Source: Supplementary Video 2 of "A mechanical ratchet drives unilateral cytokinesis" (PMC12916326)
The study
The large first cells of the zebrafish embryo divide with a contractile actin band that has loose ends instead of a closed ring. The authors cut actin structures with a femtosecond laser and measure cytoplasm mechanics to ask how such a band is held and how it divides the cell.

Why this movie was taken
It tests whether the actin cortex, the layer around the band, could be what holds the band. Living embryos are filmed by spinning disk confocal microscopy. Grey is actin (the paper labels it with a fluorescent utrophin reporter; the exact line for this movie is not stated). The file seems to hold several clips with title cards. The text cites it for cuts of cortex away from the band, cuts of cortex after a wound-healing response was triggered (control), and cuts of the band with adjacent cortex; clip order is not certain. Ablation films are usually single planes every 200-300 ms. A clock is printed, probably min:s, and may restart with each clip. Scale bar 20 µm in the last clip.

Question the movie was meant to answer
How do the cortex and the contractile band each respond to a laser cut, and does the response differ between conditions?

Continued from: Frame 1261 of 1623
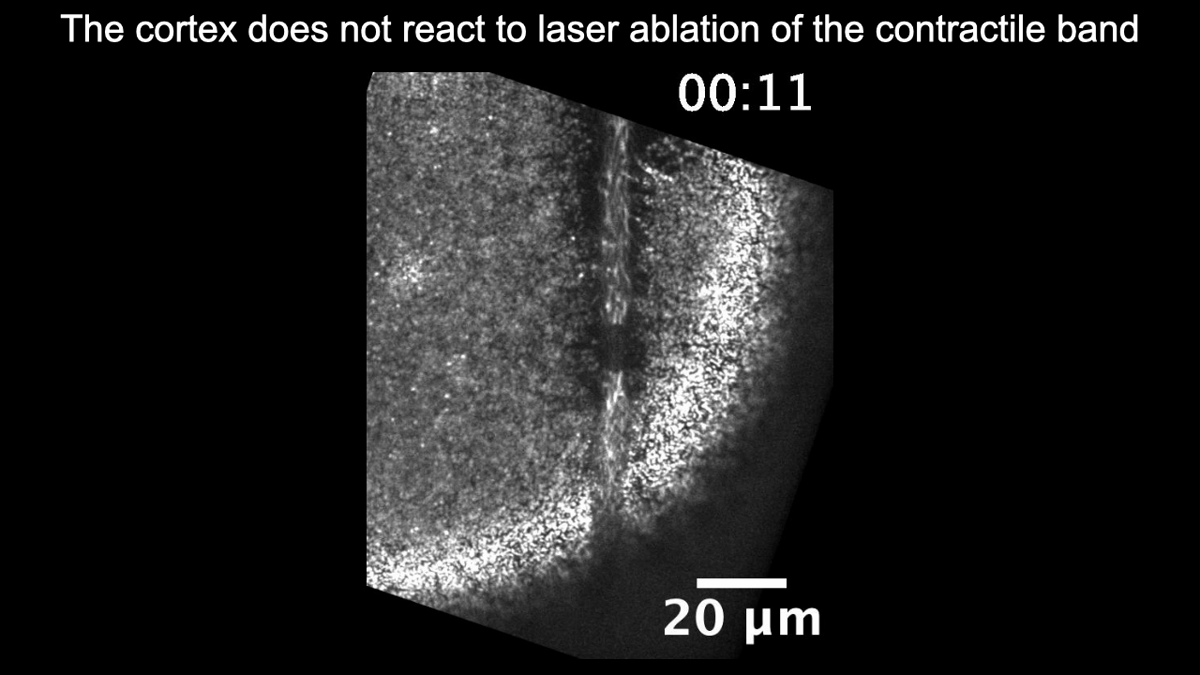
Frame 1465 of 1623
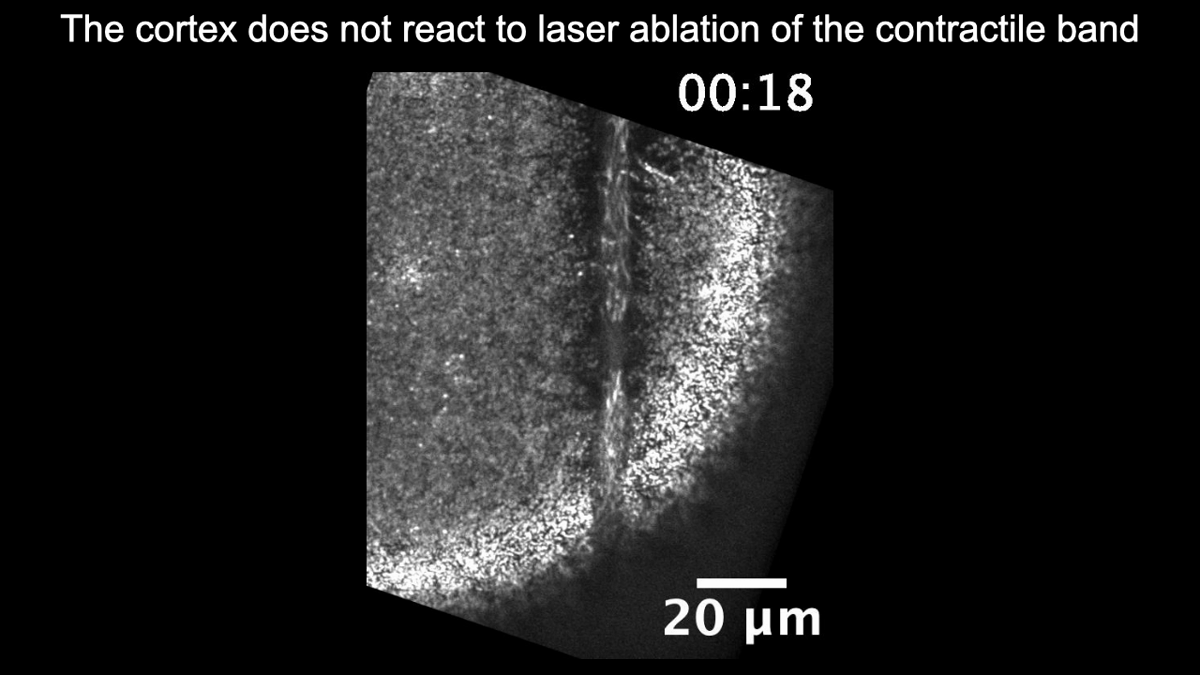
The severed band has almost stopped recoiling and is refilling its gap in place. From 00:11 to 00:18 the two ends stay about 11 µm apart; bundles on both pieces shift by at most about 0.6 µm, all in the same direction, as slow drift of this region would produce. A freely contracting cable would keep shortening, so the remaining pull is probably balanced by resistance distributed along the band rather than only at its ends.

The diffuse utrophin signal between the ends rises to about half the brightness of the longer piece beside the cut, within the band's own width, while the zones beside it stay dim. New actin assembly is likely, because the gap opened too far for simple recovery of bleached filaments, although a few surviving filaments could contribute. In other dividing cells active RhoA marks where such actin forms, and a similar cue may persist here. No aligned bundles cross the gap yet, so load-bearing repair is not shown.

The cortical clusters that were dragged along do not spring back. They stay displaced with the band's ends, as expected if they remain attached to it or rest on cytoplasm that has itself been deformed. Cortex more than about 20 µm away still shows no delayed response.

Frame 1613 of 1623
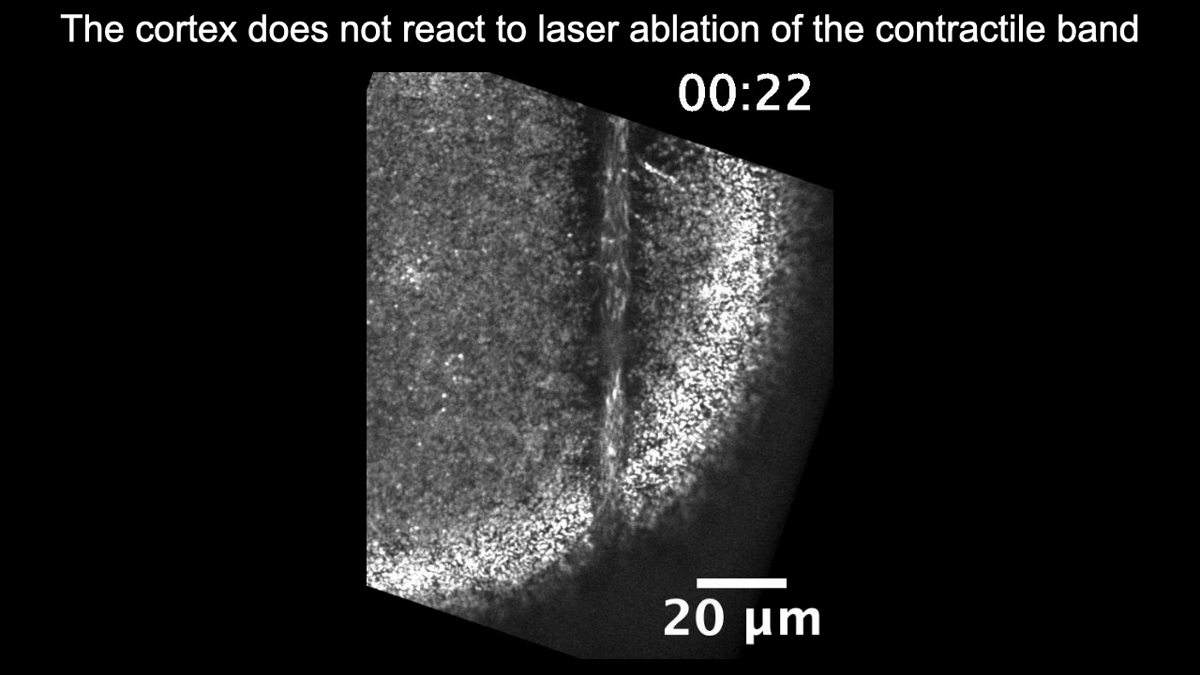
The severed band keeps rebuilding actin in its gap without pulling its ends back together. From 00:18 to 00:22 the ends stay about 11 µm apart, while the diffuse utrophin signal between them strengthens to roughly two-thirds of the brightness of the longer piece, which itself dims a little near the cut as its bundles become less distinct. This suggests local assembly along the band's path, probably guided by a persisting furrow signal such as RhoA. About 18 seconds after the cut, no aligned bundles clearly span the gap, so restored tension is not shown.

The cortical clusters beside the band remain displaced with its ends, neither springing back nor moving on, and cortex beyond about 20 µm has not responded at any time. Across the clips, plain cortex did not open, wounded cortex opened by about 1.5-2 µm, and the band by about 11 µm. The band therefore carries far more tension than the cortex. The partial, graded recoil points to support distributed along the band, through material that deforms with it over 10-15 µm to either side. That material could be the cortex itself, the cytoplasm beneath it, or both; the movie does not test which.

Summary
The early zebrafish embryo divides with an open actin band that must pull without simply shrinking along its length. Cutting the actin shows where tension lies. In the first clip, unwounded cortex, a fine meshwork without aligned bundles, was cut at about 00:02. Its edges stayed together, and the 1-2 µm mark refilled in place by 00:11. In the second clip, cortex around an earlier wound was already flowing toward it at up to about 0.3 µm/s. When cut at 00:02-00:03, its two sides separated by about 1.5-2 µm by 00:14, because the wound-facing side sped up, and the wound margin advanced. In the third clip, the bundled band was severed at 00:04. Its ends separated to about 6 µm by the end of 00:05 and 11 µm by 00:11, then nearly stopped. Cortex within about 10-15 µm of the band was carried along with the ends, while cortex beyond about 20 µm stayed put. By 00:22 diffuse actin had returned between the ends without drawing them together. The band therefore carries tension, and its graded recoil suggests support distributed along its length.

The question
The responses differ, and the movie answers this fairly clearly, though with one example per condition. Unwounded cortex did not recoil (frames 201-421). Wounded cortex flowed inward and opened modestly and slowly (509-893), so the method can reveal cortical tension. The band recoiled strongly, while the part of the same cut lying more than about 10 µm from it did not widen (1061-1261).

Whether the cortex holds the band is answered only partly. Distant cortex neither recoils nor moves, so it is not a taut sheet pulling on the band. But the cortex next to the band is dragged by up to about 2 µm and stays displaced (1261-1613), so it is mechanically coupled to the band and could share its load locally. Cytoplasm beneath could equally carry both. This movie does not separate them.

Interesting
First, the dragged cortex shows how far the band's pull reaches: displacement falls from about 1.5-2 µm near the band to nearly nothing at 20 µm, on both sides. In a companion movie of the same study, cortex beside a cut band also shifts with it while its wrinkles relax. I am confident of the motion but not of what transmits it. Tracking cytoplasmic granules or microtubules below the cortex during the same cut, and freeing the band from its cortex by cuts alongside it first, would separate the two.

Second, actin returned to the band's gap mostly within its original width, starting within about 4 s of the cut and reaching roughly two-thirds of the brightness of the adjacent piece by 00:22, while the zones beside it stayed dim. A persisting furrow signal such as active RhoA may mark the path. I am fairly sure of the pattern but not of the cause. Imaging a RhoA activity reporter with actin, inhibiting formins, and recutting the refilled gap would test the signal, the assembly and the return of tension.

Third, the wounded cortex flowed toward its wound without any visible actin ring, and its cut stayed visible about 12 s, longer than in unwounded cortex. Contractility spread through the sheet could drive the flow, and stretching may slow the refilling, but stage, display contrast and cut severity could differ. Confidence is good for the flow and low for the cause of slow refilling; a myosin reporter, and matched cuts before and after wounding in the same embryo with photobleaching controls, would test both.

